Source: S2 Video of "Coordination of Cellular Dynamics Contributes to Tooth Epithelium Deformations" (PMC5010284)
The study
The authors culture slices of embryonic mouse molar tooth germ, image them for days by confocal microscopy, and track cells to relate cell behaviour to tissue shape.

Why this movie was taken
It is the basic long-term record of an unperturbed germ. Molar germs were dissected from E12.5–13.5 embryos, their front and back ends cut off, and the middle 250–300 µm frontal slice embedded in collagen. All nuclei carry H2B-EGFP (green). The Fucci G0/G1 probe, Cdt1-mKO (red/orange), marks cells in G0/G1; overlap looks yellow. The germ contains epithelium and surrounding mesenchyme, and the paper recognises their border by a dark edge along an aligned epithelial layer. Lingual side is left. Single panel; stacks had 2 µm steps, but whether one plane or a projection is shown is not stated. One frame every 30 min for about 5 days; printed clock (h:min:s) 0:30:00 to 124:30:19. Scale bar 50 µm.

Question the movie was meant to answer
How do the shape of the tooth epithelium and the distribution of G0/G1 cells change, if at all, during culture?

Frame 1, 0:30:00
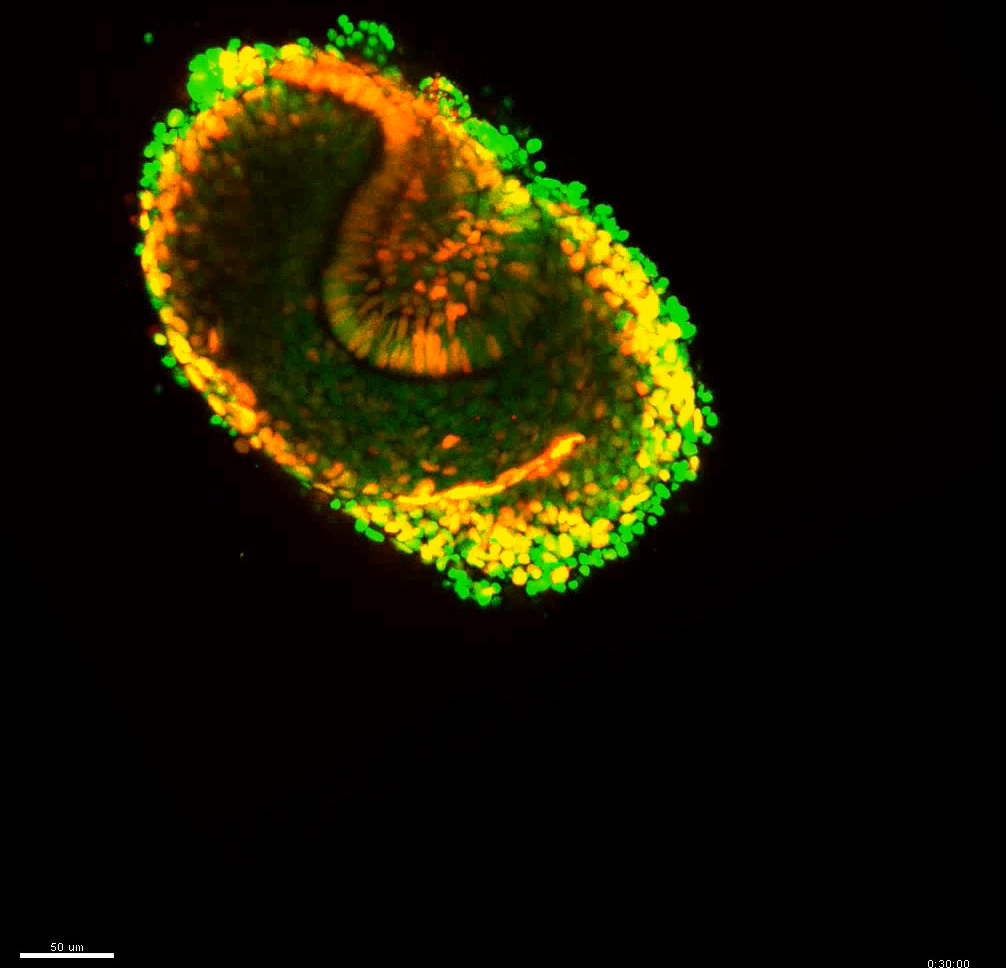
A molar germ is two tissues that shape each other: an epithelium that grows down from the oral lining, and the neural-crest-derived mesenchyme around it. In other studies, the bud's tip forms the primary enamel knot, a signalling centre whose cells leave the cycle while their neighbours keep dividing; the flanks then extend as cervical loops around the papilla, making a cap and later a bell. Here Cdt1-mKO shows which cells are in G0/G1, so the culture can test whether shape and cell-cycle pattern change together.

The germ now looks like a late bud, perhaps just entering the cap stage. The epithelium hangs from the oral layer by a neck rich in mKO, and tall basal cells, with nuclei elongated perpendicular to the dark border, line its rounded end. No cervical loops are evident. G0/G1 cells already cluster among the basal cells at the tip and in the core, so the tip group is probably an early enamel knot, though mKO alone cannot identify it. Most deep mesenchyme shows little mKO, consistent with cycling, but its H2B is also dim, so light loss at depth may contribute. The rim is brighter, and rounded cells with H2B but little mKO fringe it, possibly loosened by dissection.

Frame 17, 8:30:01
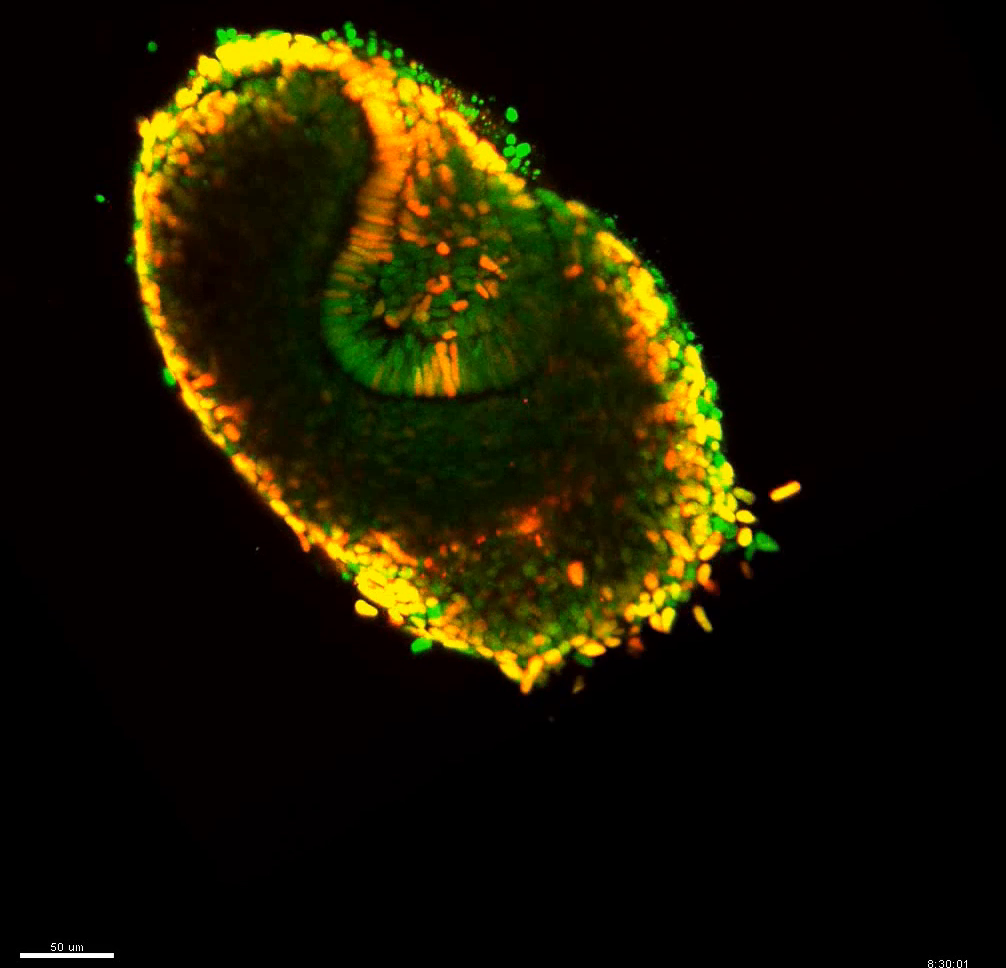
Most basal cells around the rounded end of the bud have probably entered S phase. Cdt1-mKO is destroyed as S phase begins, and here the flank cells, lingual side first, lose it over about 2–6 h while keeping their H2B. Only three or four tall cells at the tip stay bright, as does the neck, so bleaching is unlikely. The shared timing may reflect a G1 delay after dissection, now released. My earlier tip cluster was therefore too broad: only this small residue remains a knot candidate, and persistence will be the test. Fewer core cells are now mKO-positive.

The tip has advanced about 10 µm into the mesenchyme, still without cervical loops. The mesenchyme beyond it has extended further, and elongated rim cells are crawling into the collagen while the rounded fringe thins. The bright strand deep in the mesenchyme, possibly a vessel, breaks into scattered fragments, perhaps regressing without blood flow, though movement out of the plane could contribute.

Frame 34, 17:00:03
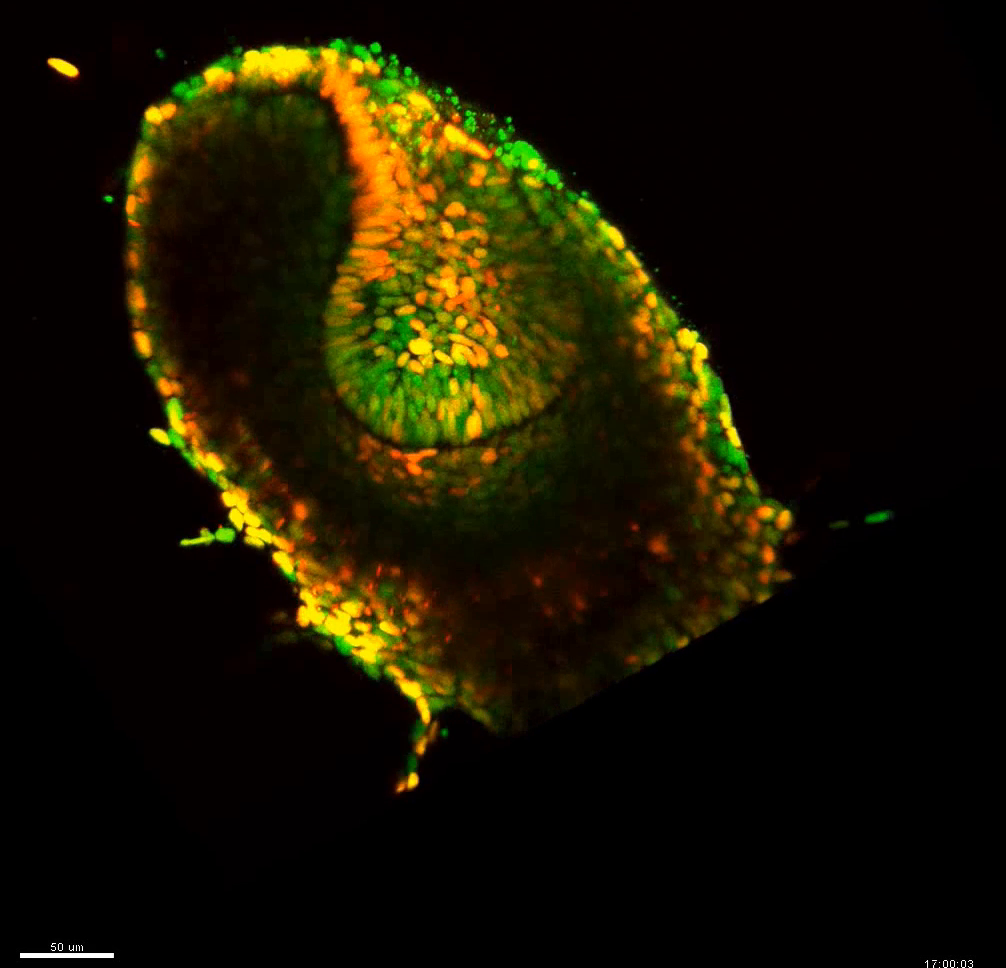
The epithelial cells are probably returning to G1 after the earlier wave of S-phase entry. Many core cells regain Cdt1-mKO, joining the neck in a nearly continuous G0/G1 column, and from about 12–14 h weaker mKO reappears in basal cells, especially on the buccal flank. That timing fits completed division, though I cannot follow individual mitoses. The bright tip group persists to about 14 h, then loses its distinctness as some cells dim and neighbours brighten. This weakens its case as a stable enamel knot, unless its cells moved out of plane.

The bud meanwhile lengthens by roughly 20 µm and broadens modestly, so growth continues, still without clear cervical loops. Just beneath the tip, flattened mesenchymal nuclei become clearer, and a cluster on the lingual side gains mKO from about 14 h, perhaps entering G1 in the future papilla; a clearer view at depth may contribute. The straight far edge of the mesenchyme is the recording boundary, so its outgrowth can no longer be measured there.

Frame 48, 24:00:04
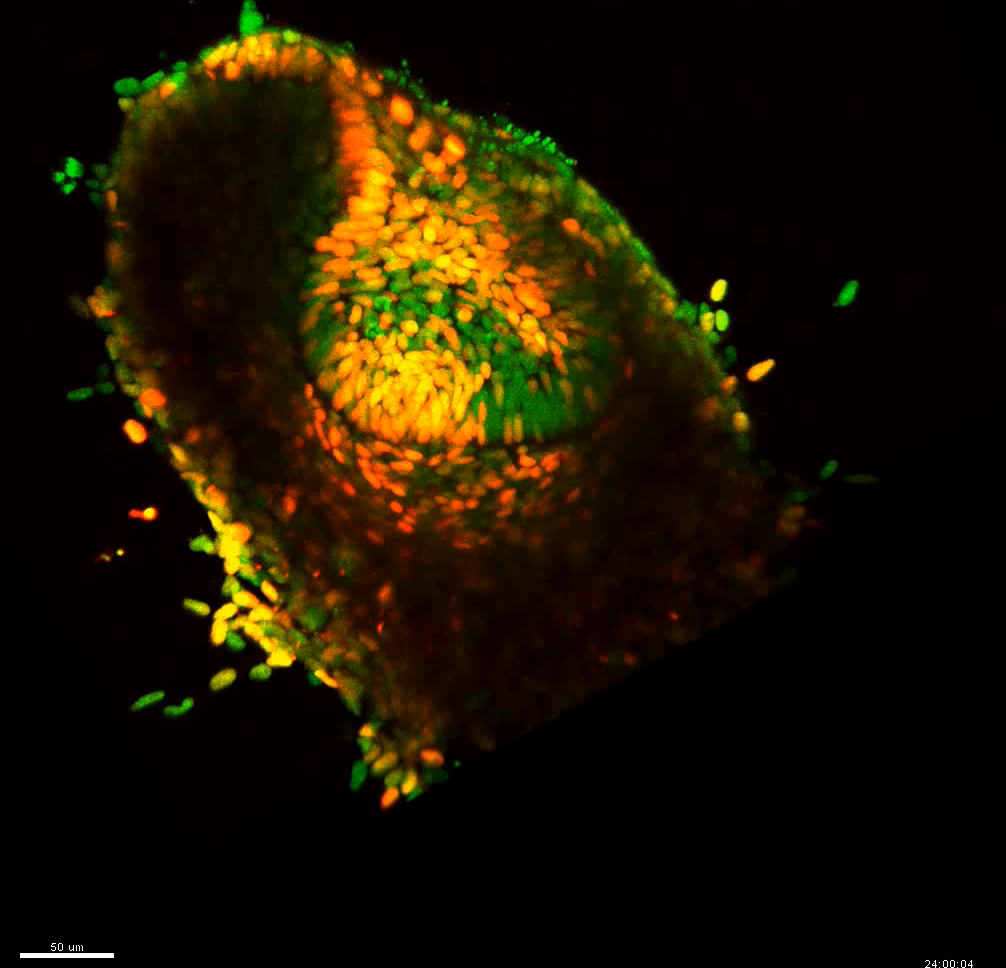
The epithelium is splitting into two cell-cycle domains as the bud flattens toward a cap. Until about 19–20 h most basal cells carry moderate mKO. Buccal basal cells then lose it by about 23 h while keeping H2B, so they probably enter S phase after a G1 of several hours. Cells at the lingual side of the tip instead brighten together, and by 24 h they form a compact group several cells deep with a sharp boundary. Continued G1 or cell-cycle exit would explain this. The group is a stronger enamel-knot candidate than the earlier residue, though its link to those cells is untraced and its persistence untested.

The epithelium widens by roughly 30 µm with almost no further tip advance. Its end flattens and its buccal corner bulges, perhaps the start of a cervical loop fed by cycling cells. Beneath it, mKO-positive mesenchymal cells extend into a broad crescent, strengthening the case for G1 accumulation in the future papilla. More rim cells have left for the collagen.

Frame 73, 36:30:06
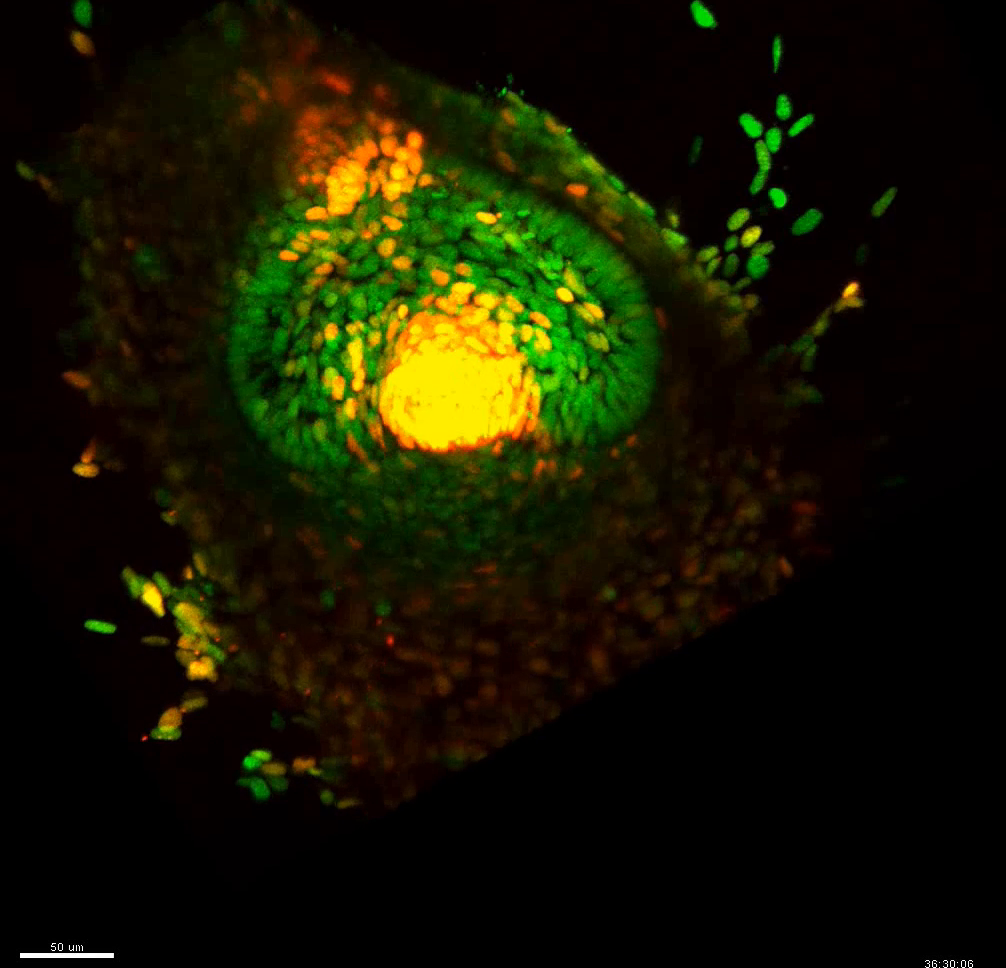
The tip group now behaves like a primary enamel knot: it stays in G0/G1 for more than 12 h while cells on both sides cycle. Its mKO climbs until single nuclei can hardly be resolved, as expected if the probe accumulates without S-phase destruction and the cells pack together. Lingual flank cells lose mKO by about 30 h, leaving the knot, still roughly 80 µm wide, between two cycling domains. Core cells follow, and the upper buccal band thins until only the neck and scattered cells remain positive.

The epithelium broadens by about 60 µm, but the knot's base hardly advances. Both flanks swell outward, and the lingual one now reaches slightly below the knot, a cap with incipient cervical loops. Proliferation beside a non-dividing centre could enlarge the flanks. It may not be what bends them: in other molar explants the cap still forms when proliferation is blocked, and basal constriction beside the knot is proposed instead (PMC6761786). Cell shape is not labelled here, so the cause stays open.

The papilla crescent loses most mKO by about 34 h while packed H2B nuclei become clearer, so my earlier G1 accumulation was transient; these cells probably entered S phase.

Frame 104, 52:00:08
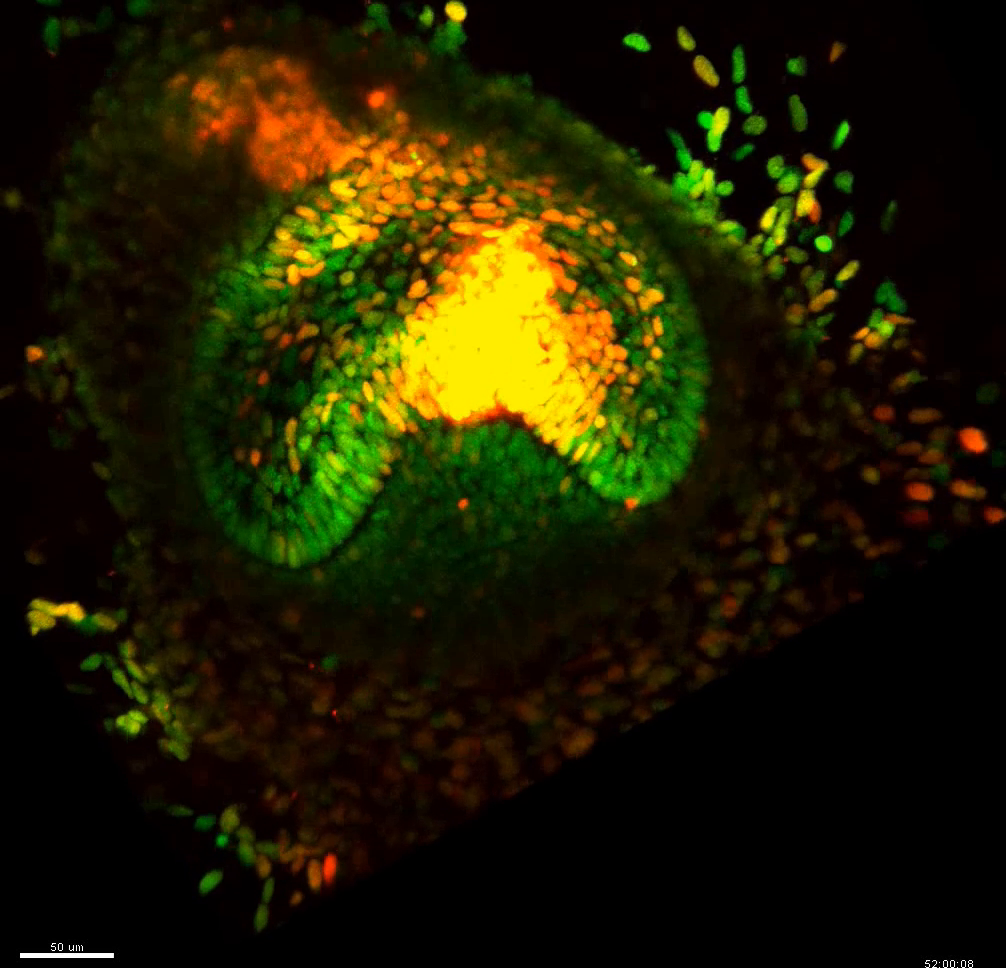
The germ passes into a definite cap: both cervical loops grow down around the papilla while the G0/G1 knot stays at the vault. By about 44 h the knot's base is clearly recessed. By 52 h the lingual loop has descended roughly 50 µm and the buccal one about 30 µm, while the knot base has shifted slightly back toward the oral side. Both loop tips keep little mKO, so cycling cells probably feed the extension, while basal-cell shape change, rearrangement or papilla forces may make the fold. The papilla between them stays H2B-dense and mKO-poor, consistent with cycling.

The knot stays compact until about 45 h. From about 47 h the G0/G1 domain tapers up into the core, and by 52 h it also runs down the buccal inner epithelium. Graded mKO at its edges suggests neighbours are joining it, though movement of knot cells is not excluded. The upward extension resembles an enamel cord, so not all mKO-bright cells need be knot.

Separately, the core cells on the oral side, mostly mKO-poor at 42 h, regain mKO from about 46 h and connect with the neck by 52 h. They are probably slowing or leaving the cycle as the core matures. Lingual core nuclei spread apart, perhaps early stellate reticulum.

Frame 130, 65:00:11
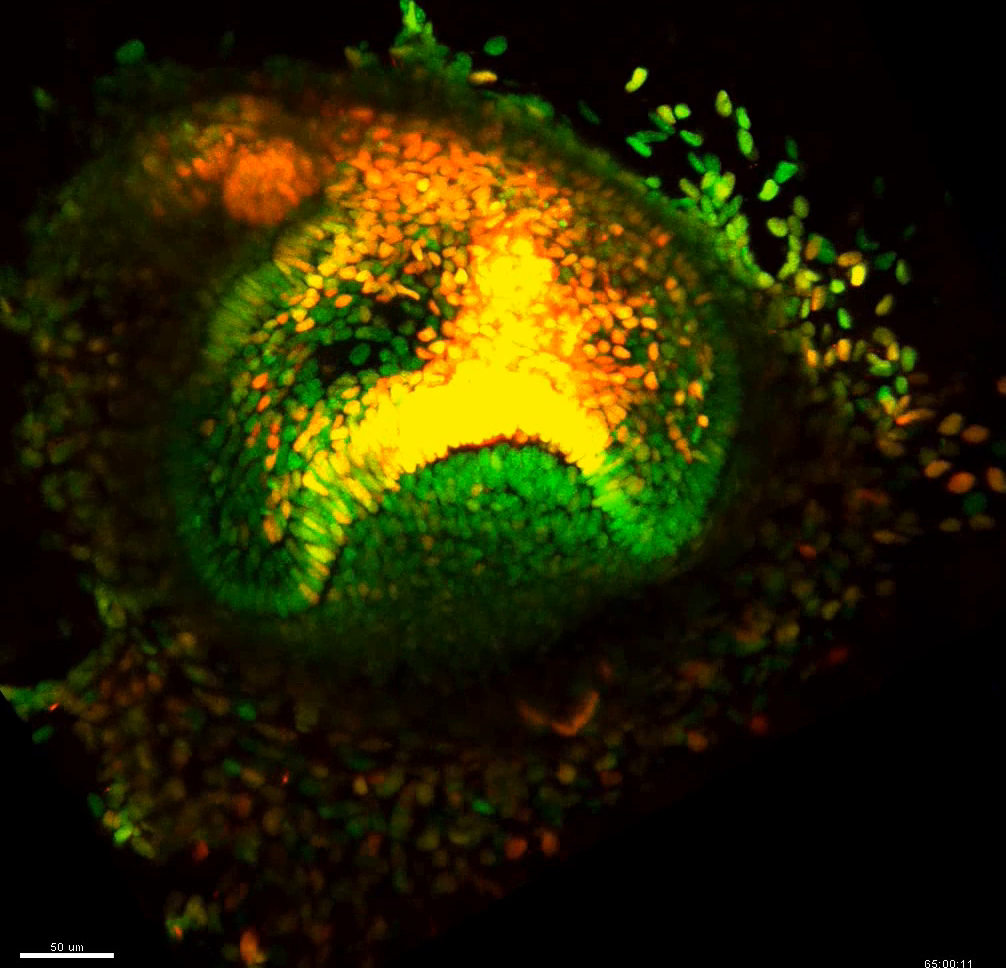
The inner enamel epithelium is joining the G0/G1 domain from the vault outward. mKO was mainly buccal beside the knot; from about 54 h it spreads through the tall lingual inner cells, graded downward toward the loop. Progressive lengthening of G1 or cycle exit would explain this, possibly early differentiation, though sideways movement of knot cells could contribute. Both loop tips stay mKO-poor, so they probably keep cycling. The base of the domain widens from about 100 to 140 µm, while its upper part narrows into a stalk, strengthening the enamel-cord reading. The sharpest narrowing comes after 63 h, so a shift of plane may add to it. The knot can no longer be delimited by mKO alone.

The oral-side core becomes almost entirely mKO-positive by about 58 h. From about 59–60 h small H2B-bright, mKO-poor specks gather at the stalk's oral end, probably fragments of dying cells; in vivo the primary knot is removed by apoptosis (PMC5845891).

The cap is approaching an early bell: the loops deepen by another 10–15 µm relative to the vault, and the arch broadens over a dense, still mKO-poor papilla. From about 56 h a space opens among lingual core cells and enlarges, supporting early stellate reticulum with fluid-rich matrix, although cell loss is not excluded.

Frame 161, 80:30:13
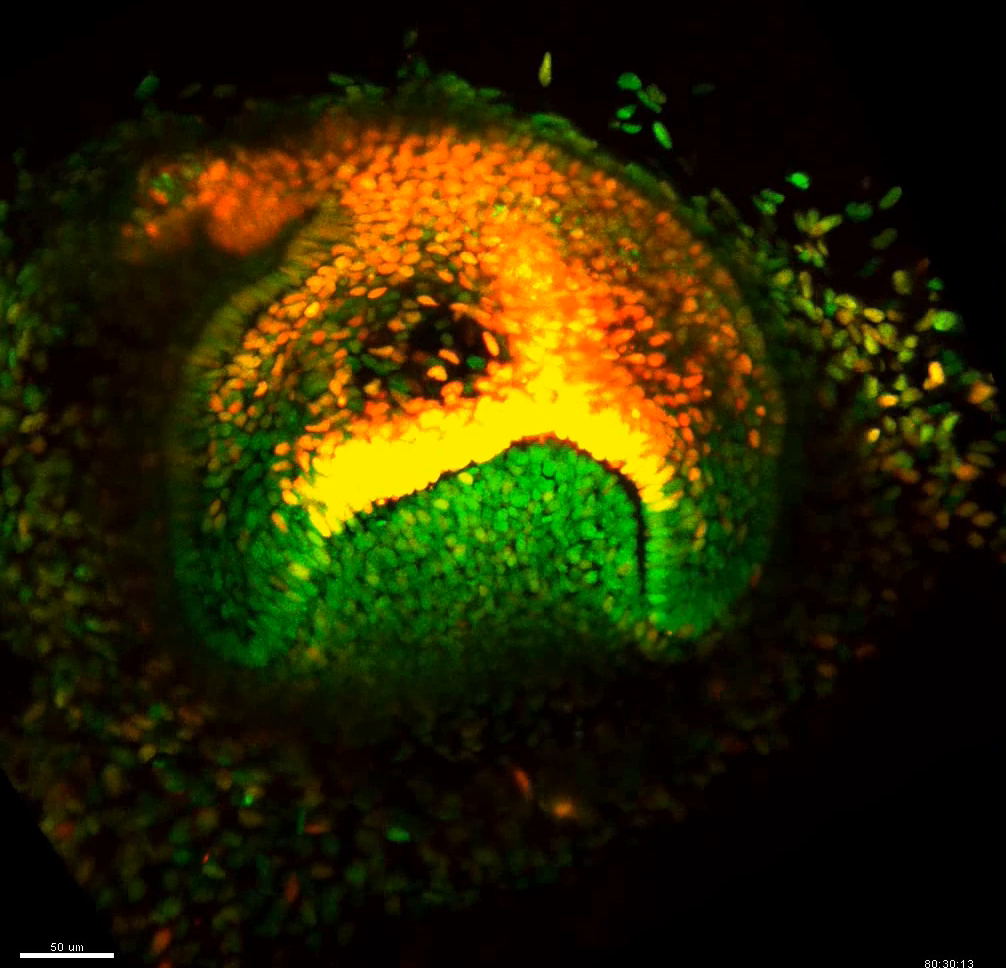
The cap becomes an early bell as more of the inner enamel epithelium settles into prolonged G0/G1 while the cervical loops keep growing. The intensely mKO-positive sheet extends from about 140 to 190 µm, mostly down the lingual slope. Cells nearer both loop tips remain mKO-poor, and the graded lingual edge sharpens, consistent with cycling distal to a slow or arrested zone. The loops descend another 30–40 µm while the vault apex stays level, deepening the papilla. The fold also becomes asymmetric: the lingual inner epithelium straightens, the buccal wall steepens, and the apex sharpens and shifts buccally. This may prefigure a cusp, but mKO cannot reveal a secondary knot within the uniformly bright sheet.

Many lingual stellate-like cells around the persistent space gain mKO, so they too are probably slowing their cycle as they differentiate. The papilla remains mostly mKO-poor, with scattered positive cells. From about 70 h the cord-like stalk loses brightness and definition while granular, H2B-bright specks collect at its oral end and along its buccal side. They look like nuclear fragments, so some cord cells are probably dying, as in the apoptotic removal of the knot in vivo (PMC5845891). No death marker is present, and dispersal or a plane shift could add to the fading.

